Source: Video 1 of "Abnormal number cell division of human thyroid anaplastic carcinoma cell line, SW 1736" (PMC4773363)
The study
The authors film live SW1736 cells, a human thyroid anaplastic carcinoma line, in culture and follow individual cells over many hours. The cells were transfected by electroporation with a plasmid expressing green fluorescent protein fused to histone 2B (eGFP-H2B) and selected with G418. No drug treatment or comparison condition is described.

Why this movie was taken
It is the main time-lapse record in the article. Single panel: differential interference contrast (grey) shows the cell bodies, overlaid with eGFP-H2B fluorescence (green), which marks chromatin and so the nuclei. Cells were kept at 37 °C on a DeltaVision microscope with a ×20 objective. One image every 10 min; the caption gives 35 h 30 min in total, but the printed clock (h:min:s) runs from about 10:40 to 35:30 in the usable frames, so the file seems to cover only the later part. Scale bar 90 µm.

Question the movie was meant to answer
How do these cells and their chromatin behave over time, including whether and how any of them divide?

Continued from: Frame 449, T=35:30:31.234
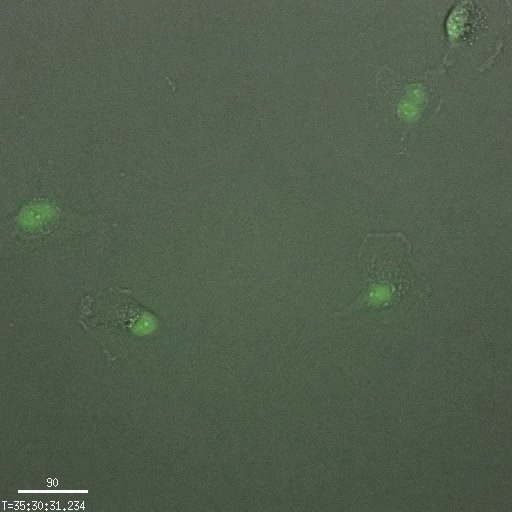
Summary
These thyroid carcinoma cells alternate between crawling and, in one case, division. Crawling depends on a thin lamella, probably driven by actin assembly, pulling against rear adhesions that release in steps. Compact cells carry their nuclei at roughly 1 µm/min and steer by letting one lobe of the front win. From 10:40 to about 19:00 every visible nucleus stays in interphase, while one cell with a nucleus about 50 µm across spreads widely and moves little.

Between 19:10 and 19:30 that cell retracts and rounds into mitosis. Its H2B-labelled chromosomes form a multi-armed figure that holds almost unchanged from about 20:30 to 20:50. By 21:00 at least four H2B masses have separated and furrows cleave the cell, probably around a tetrapolar spindle. The daughters re-spread from 21:30, and by 22:40 four bodies contain H2B. Crawling probably stretches the bridges between them; the last visible one breaks between 24:10 and 24:20. One daughter leaves view. The other three remain alive and in interphase at 35:30, about 14 h after cleavage.

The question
The movie partly answers it. It clearly shows motile interphase cells with H2B spots inside mostly smooth nuclei, and one large-nucleated cell making a four-way division whose daughters separate and survive for hours. The key frames are 19:20 (retraction), 20:30–20:50 (multi-armed chromatin), 21:00 (separated H2B masses, furrows), 22:40 and 24:00 (four H2B-containing bodies), and 35:30 (three visible survivors).

The spindle poles are unlabelled and anaphase falls between frames, so tetrapolarity is inferred. The chromosome content of each daughter, the fate of the one that left, and whether any can divide again remain unknown. One observed division cannot show how common this is.

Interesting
1. The daughters' nuclei differ. At 23:20–24:00 the left and right nuclei give similar total H2B signal, the lower about two-thirds and the upper about one-third as much. At 35:30 the left nucleus is about as long as its parent's but narrower, so clearly smaller in area, and still larger than the lower daughter's. Unequal chromosome shares would explain this, as reported after multipolar segregation elsewhere (PMC13267767), but flattening, focus or later replication may contribute. Quantitative DNA staining and chromosome FISH on the tracked daughters would test it.

2. The right daughter's nucleus notches at 28:50, again from 31:20, and is most constricted at 34:40–35:00, without condensing. The envelope may be weak, or the cytoskeleton or a neighbour's strand may squeeze or pull it; two joined nuclei are also possible. I am confident of the shape only. Lamin imaging and myosin inhibition would help.

3. Cells often redirect their fronts after close encounters, as at 16:30–18:00 and 24:30–25:00, suggesting retained contact inhibition of locomotion. It is not uniform: the granule-rich cell overlaps the right daughter from 33:00 and turns away only after 34:30. My confidence is moderate, since thin-edge contact is often unresolved and cells also turn alone. Membrane labelling, comparison with isolated-cell turning rates, and blocking candidate Eph or cadherin signalling would test it.

